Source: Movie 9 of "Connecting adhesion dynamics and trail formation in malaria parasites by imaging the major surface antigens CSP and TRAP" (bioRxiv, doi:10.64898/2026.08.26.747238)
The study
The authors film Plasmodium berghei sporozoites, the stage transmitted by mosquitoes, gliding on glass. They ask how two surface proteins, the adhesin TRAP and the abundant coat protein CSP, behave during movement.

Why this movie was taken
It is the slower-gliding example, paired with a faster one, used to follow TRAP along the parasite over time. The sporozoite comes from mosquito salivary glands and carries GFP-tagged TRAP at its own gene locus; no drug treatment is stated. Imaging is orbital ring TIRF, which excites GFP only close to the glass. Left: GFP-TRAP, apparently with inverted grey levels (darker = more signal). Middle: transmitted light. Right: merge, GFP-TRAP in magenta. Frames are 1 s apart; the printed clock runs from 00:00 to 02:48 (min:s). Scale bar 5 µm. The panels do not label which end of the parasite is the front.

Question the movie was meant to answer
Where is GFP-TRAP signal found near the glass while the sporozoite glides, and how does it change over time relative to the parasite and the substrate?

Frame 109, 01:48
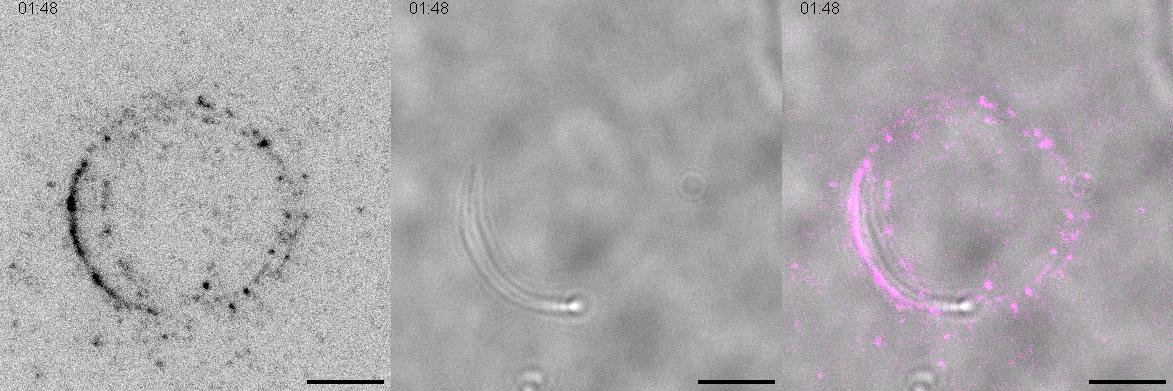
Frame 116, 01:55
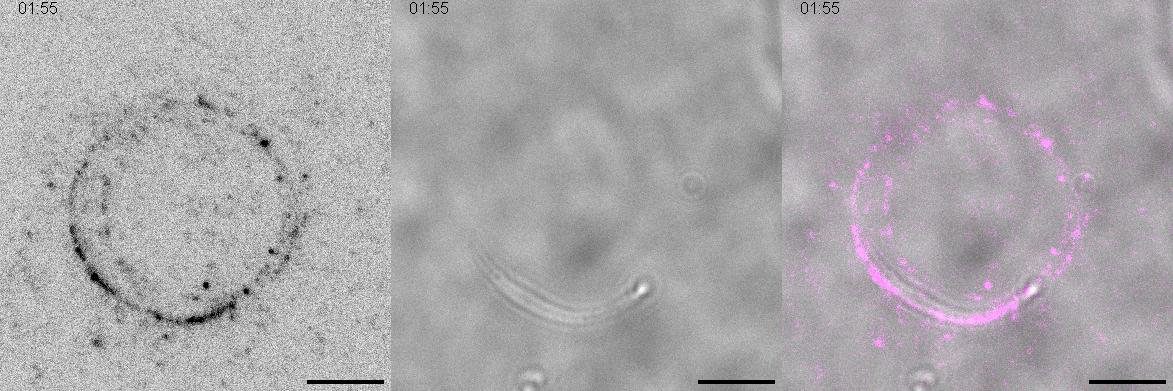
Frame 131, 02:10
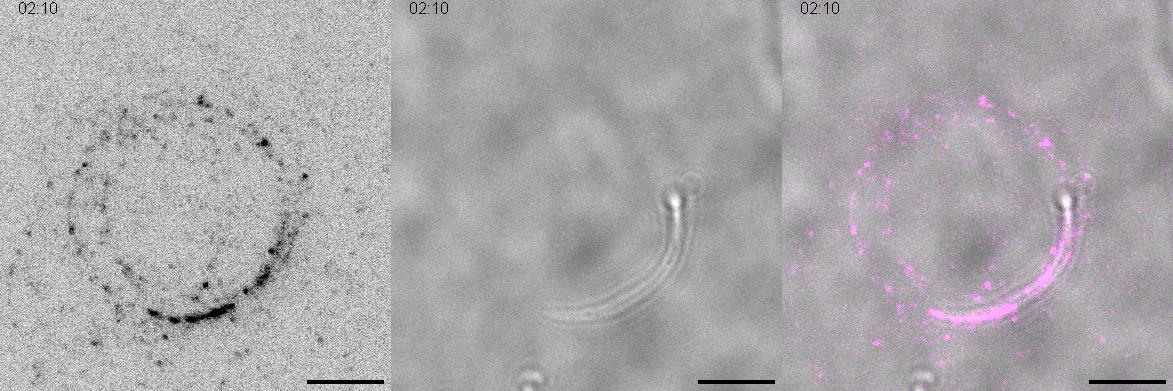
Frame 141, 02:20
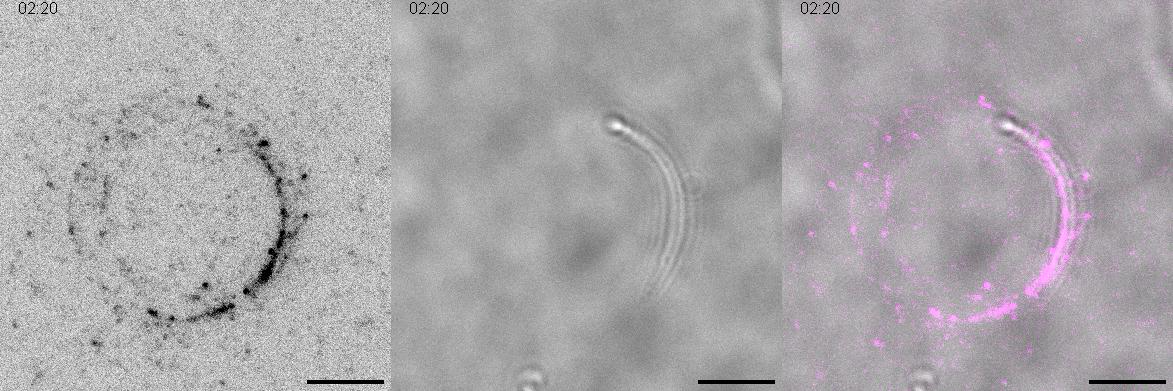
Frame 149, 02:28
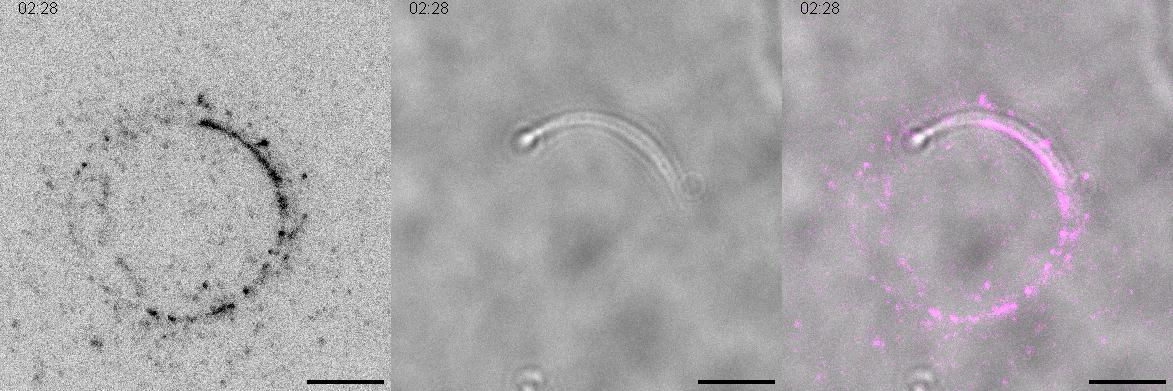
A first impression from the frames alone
Edges of new TRAP contacts coincide with older deposits, so shed TRAP may set where contacts stop and start. Seen: the dense contact built from about 01:53 has a front edge that stays, from about 01:55 to 02:10 and beyond, at a punctum with a spur already present at 00:00. The back of the next contact (02:10-02:20) lies at another punctum also present at 00:00. The bare gap, a little over 1 µm, is therefore bounded by old deposits on both sides. Less clearly, at the top of the circle the 02:28 front edge and the following gap lie close to older puncta and a spur. Inference: shed TRAP, membrane or a bump on the glass may interrupt or nucleate adhesion, giving discrete patches. This tempers the earlier conclusion that deposits have no influence. With many puncta on the ring, chance alignment is a real alternative.

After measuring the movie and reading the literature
Adhesion edges do not track old TRAP deposits
In one gliding malaria sporozoite an adhesive contact stopped at an old TRAP spot on the glass, but only 1 of its 16 sharpest contact edges lay that close to an old spot, fewer than chance predicts; an exploratory hint remains that contact is weaker around the brightest spots.

What could not be tested comes first: whether the result holds in a second cell (tracking failed in three other movies), and whether contacts differ on clean or pre-coated glass. Everything below concerns one cell.

A malaria sporozoite glides by laying down patches of the adhesin TRAP at its front, passing over them, and leaving part behind on the glass. This cell circles over its own litter. The first reader asked whether that litter decides where the next patch stops and starts.

The local picture is largely real. Two bright spots present from the first frame lie 1.3 µm apart on the third-lap track. A dense contact ends within 0.1-0.4 µm of the first, and its edge stays there from frame 114 to 147 as the head moves on (raw frames). The other side is less tidy: the next contact starts about 0.6 µm beyond the second spot and reaches it only around frames 138-141. On the first pass signal appeared to bridge the same spots; on the second a contact again began just past the second spot.

The general claim fails here. Over 103 µm of path, only 1 of the 16 steepest edges lies within 0.35 µm of a deposit, where chance predicts about 3.4. Sharp edges also formed on glass near background. With all edges, none of 18 settings gave p below 0.16; two small subsets reached 0.06-0.08. The test would have found anchoring of half the edges in 64-93% of simulations; weaker anchoring is not excluded. A coarse check in two other movies found 5 of 36 patch ends on earlier bright signal, nominally above 5%, but that signal includes the parasite itself.

The gap looks like ordinary contact turnover. Just beyond the second spot, near-glass signal lagged the head by 6-10 s, against mostly 0-4 s. That the front was lifted is inference; height was not measured. Two other long lags also sit at deposits, where the measure is biased. Turnover of discrete sites from front to rear is in the source paper and in earlier interference microscopy.

One loose end remains. Contact is weaker beside the brightest on-track deposits (138 against 161 grey levels; 6 of 6 clusters, five physical sites; p 0.001, or 0.01 without the reported site), and not beside off-track ones. This was found after the fact, weakens with other settings (p up to 0.08), and is confounded by shifts in the path. Its cause is untested. Fig. 4H plots this movie along the moving body, which cannot show the relation, and I found no mention of it.

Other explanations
1. Deposits, or something under them, locally weaken contact (about 15%).
For: under-body signal 0.4-1.2 µm either side of the brightest on-track deposits is 138 against 161.5 expected; 6 of 6 clusters are below that mean; p 0.0012. The six clusters are five physical sites, since A/B is met on two passes; counting it once gives p 0.006, leaving it out p 0.010. Off-track deposits show no effect, p 0.33-0.97. Six of 12 low-contact stretches lie within 0.3 µm of a deposit, but subtracting the deposit biases that count and no null was computed.
Against: devised after the edge test failed; one cell. Other widths give p 0.012 and 0.049, and a lower deposit threshold p 0.03-0.04 (0.04-0.08 without A/B). Radial path shifts are a confound: slope 0.22 and 0.55 at two of the strong deposits (mean 0.08), and contact falls with slope, r -0.23.

2. Deposits nucleate contact (about 2%). For: contacts begin near B on two passes. Against: contact is lower beside deposits; overall correlation -0.12, not significant.

3. A fixed bump or non-adhesive area under A-B (about 10%). For: starts just past B on 2 of 3 passes; dark out-of-focus shading near A/B in DIC. Against: pass 0 appears to bridge A-B; the shading is broad and unidentified.

4. Imaging artefact (about 3%). For: plateaus come close to display saturation. Against: small drift, and the edge is visible in raw frames.

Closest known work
Nearest: 10.64898/2026.08.26.747238 (source, opened). Same movie; discrete TRAP sites fixed to the glass, then left as trail. It does not compare contact edges with old deposits. What is left as new is a negative result for edges in one cell, plus an exploratory dip in contact beside bright deposits.

PMC12583564 (opened in passages): RICM of circular gliders; a site forms at the front, grows, and disassembles at the rear while another forms at the front. Same contact cycle; no test against old trails.

PMC3406075 (opened in passages): TRAP shedding and stained trails. Same deposits; no re-encounter in the passages read.

PMC12884444 (opened in passages): distinct force foci; cites Münter et al. 2009 on turnover of discrete adhesion sites (not opened). No trail interaction in the passages read.

Two searches, on own-trail following and deposited footprints, returned no title or opening on sporozoites re-adhering at their own deposits.

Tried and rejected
Edge-deposit distance at three deposit thresholds, three ways of handling the punctum (difference, raw, inpainted) and two edge scales: null. Lap-to-lap recurrence of contact: not seen (12). Head brightness or speed as predictor of late landing: r 0.006 and -0.21 (25). Automatic head tracking in movies 6, 7 and 8 stuck on deposits, so its edge test is invalid and unused (26). Replaced by patch ends before and after in movies 6 and 7: 3 of 22 and 2 of 14 ends exceed the 95th percentile of random boxes, nominally above 5% and so against my reading, while median pre-signal at ends is at or below random (6.05 against 6.2; 2.15 against 6.8 sd). Part of the bright prior signal is the body, and random boxes cover empty glass, so it decides little (34). The flank test is exploratory (33, 37).

